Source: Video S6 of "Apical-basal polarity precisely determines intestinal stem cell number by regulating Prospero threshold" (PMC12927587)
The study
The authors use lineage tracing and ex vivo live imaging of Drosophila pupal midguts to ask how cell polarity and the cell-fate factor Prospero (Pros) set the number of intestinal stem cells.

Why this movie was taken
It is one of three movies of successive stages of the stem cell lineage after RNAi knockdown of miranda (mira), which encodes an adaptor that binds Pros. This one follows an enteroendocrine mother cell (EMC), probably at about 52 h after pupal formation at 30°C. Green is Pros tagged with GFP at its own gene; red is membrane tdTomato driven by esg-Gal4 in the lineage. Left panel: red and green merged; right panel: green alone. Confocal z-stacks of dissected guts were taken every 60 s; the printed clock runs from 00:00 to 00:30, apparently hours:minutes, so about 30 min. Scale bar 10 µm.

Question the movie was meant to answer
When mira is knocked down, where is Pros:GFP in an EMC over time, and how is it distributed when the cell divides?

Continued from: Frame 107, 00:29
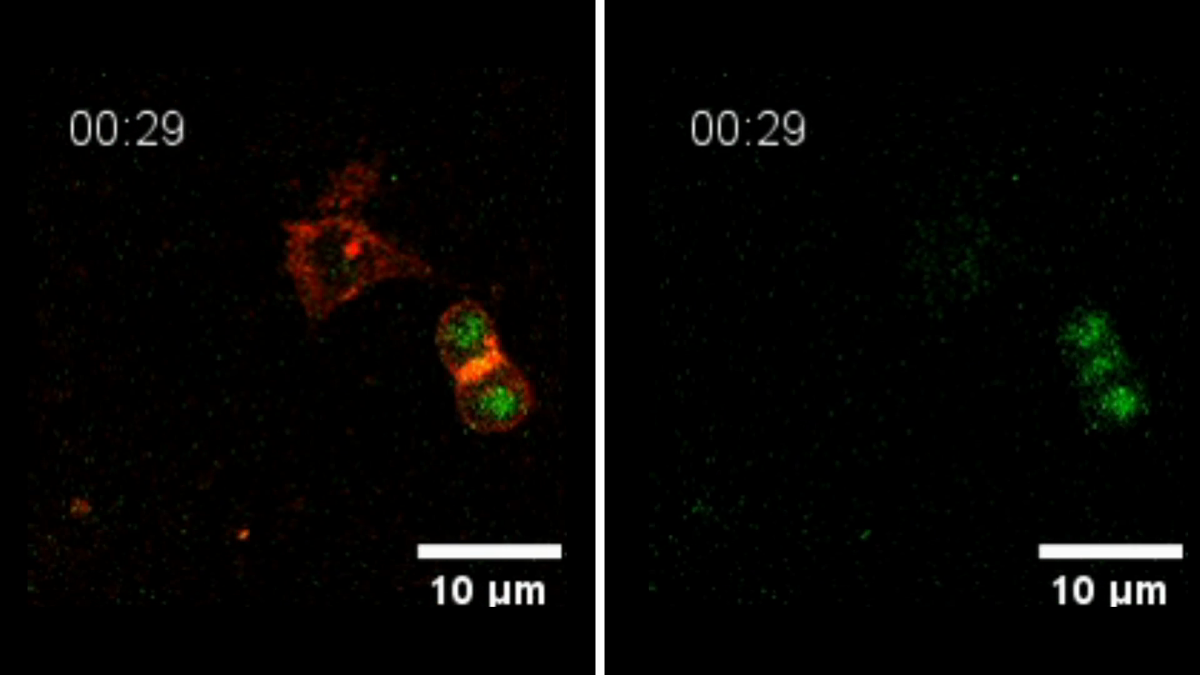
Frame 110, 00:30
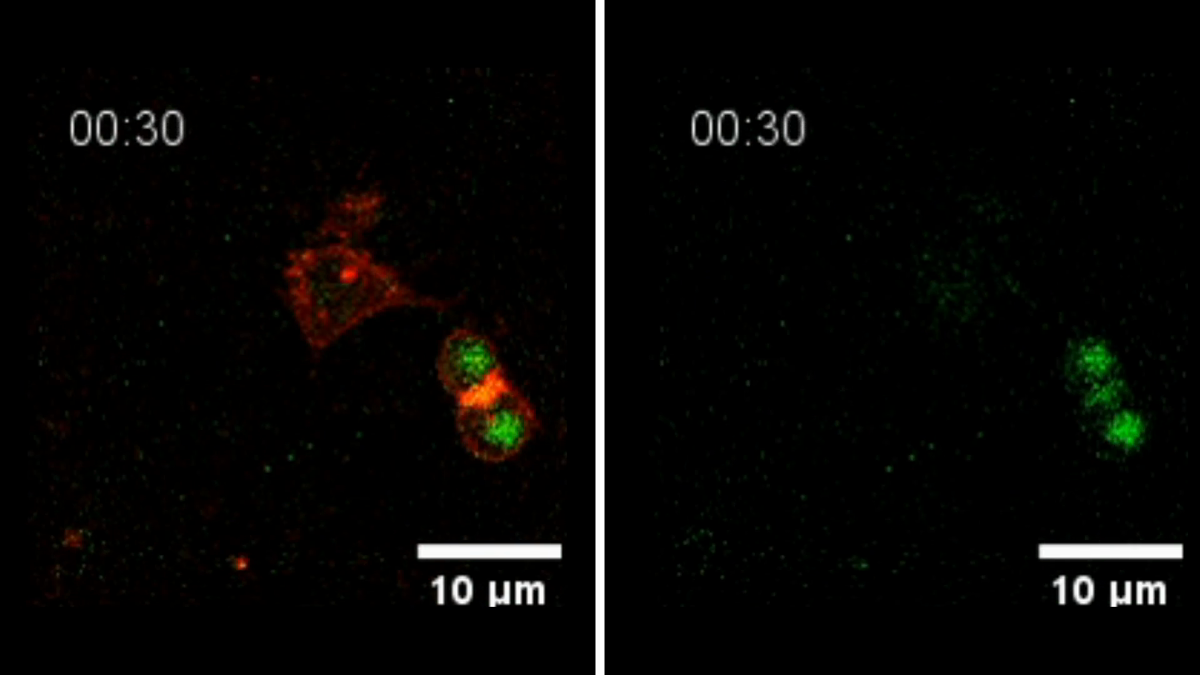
Both daughters keep pulling Pros back into their nuclei, and the neighbour-side cell's Pros:GFP is brighter and more compact than a minute ago. The far daughter brightens too and stays ahead, with about 15-20% more signal in its nuclear region. Sister nuclei in an apparently control EMC differ by up to about 20%, so timing, focus or ordinary variation could account for this. The tdTomato-rich interface persists, and complete separation remains unproven.

The neighbour's process now reaches farther toward the nearer daughter as a thin thread, narrowing the gap from about 2 to 1 µm. The link may therefore have thinned or left focus, or the process may be regrowing; renewed contact is not clear. The whole group shifts together with nearby specks, so the gut moved.

Over 30 minutes, Pros left the nucleus, stayed diffuse through mitosis and entered both daughters' nuclei. This is compatible with loss of Mira tethering but does not show it: EMCs normally divide symmetrically, and two apparently control EMCs in companion movies also keep Pros diffuse and refill both sister nuclei. In this cell the knockdown has no visible effect on how Pros is shared.

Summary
In this lineage, Prospero (Pros) promotes enteroendocrine fate from the nucleus. During mitosis it becomes free in the cytoplasm, where Miranda can tether it to the cortex. Here, with mira knocked down, the presumed EMC kept Pros:GFP nuclear until about 00:07 while it drew in its processes and shortened from about 12 to 9 µm. At 00:08-00:09 the nuclear barrier opened and Pros filled the cell with little loss of total signal; the cell became nearly circular by 00:11. Pros stayed diffuse while the cell remained undivided, probably aligning chromosomes, though neither chromosomes nor spindle are labelled. The cell lengthened slightly from 00:19 and clearly by 00:22, furrowed at 00:23, and formed two similar-sized daughters by 00:25. Pros release to furrow took about 15 minutes, against about 27 in two apparently control EMCs; one cell cannot show that this difference matters. From 00:27 to 00:30 both daughters gathered Pros into compact central regions, presumably re-forming nuclei, as a tdTomato-rich interface formed between them. The neighbour kept a trace of Pros, did not divide, and stayed visibly linked to the dividing cell until about 00:26.

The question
Answered for this cell, but not as a test of Mira. Pros:GFP is nuclear in interphase (00:00-00:07), diffuse without a lasting crescent in mitosis (00:09-00:21), roughly equal in both daughters at division (00:23-00:25), and nuclear in both by 00:29-00:30. The far nucleus holds about 15-20% more at 00:30, no more than sister nuclei differ in an apparently control EMC. Two companion movies without printed genotypes, apparently controls, show EMCs with the same sequence: nuclear, diffuse, then in both sister nuclei. In one of them the neighbouring stem-like cell has a clear Pros crescent under the same imaging, so a strong crescent could have been seen. The knockdown therefore makes no visible difference to Pros sharing here, which fits an EMC division that is symmetric anyway. Knockdown strength is not shown, and weak crescents could be lost in noise.

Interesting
1. The EMC divides roughly along its interphase long axis (compare 00:05 and 00:25), with its link to the neighbour near one pole. Shape memory or attached processes might orient the spindle. One companion EMC does the same, but another divides roughly across the direction of its neighbour, so this is not a rule. Test: label spindles, measure axes in many EMCs, and laser-cut the link before anaphase.

2. A small Pros:GFP focus appears at 00:22, enters only the neighbour-side daughter and fades by 00:27. It holds about 3-4% of the signal. Similar foci appear in the companion EMCs, so it is probably a feature of mitotic Pros:GFP rather than of mira loss; it could be a condensate, an aggregate or a vesicle. Test: compare GFP alone, with faster imaging, photobleaching and endosome markers.

3. The daughters' narrow neck becomes a flatter interface within about five minutes (00:25-00:30), modestly wider and about 1.6 times brighter in tdTomato. Sister adhesion or membrane delivery could cause this; overlapping membranes could exaggerate it. The Pros:GFP channel brightens there about five times more than equally bright tdTomato elsewhere would explain, so some Pros may linger between the nuclei; this is uncertain. Test: image E-cadherin, myosin and Rab11, check whether blocking each prevents the widening, and image tdTomato without Pros:GFP.

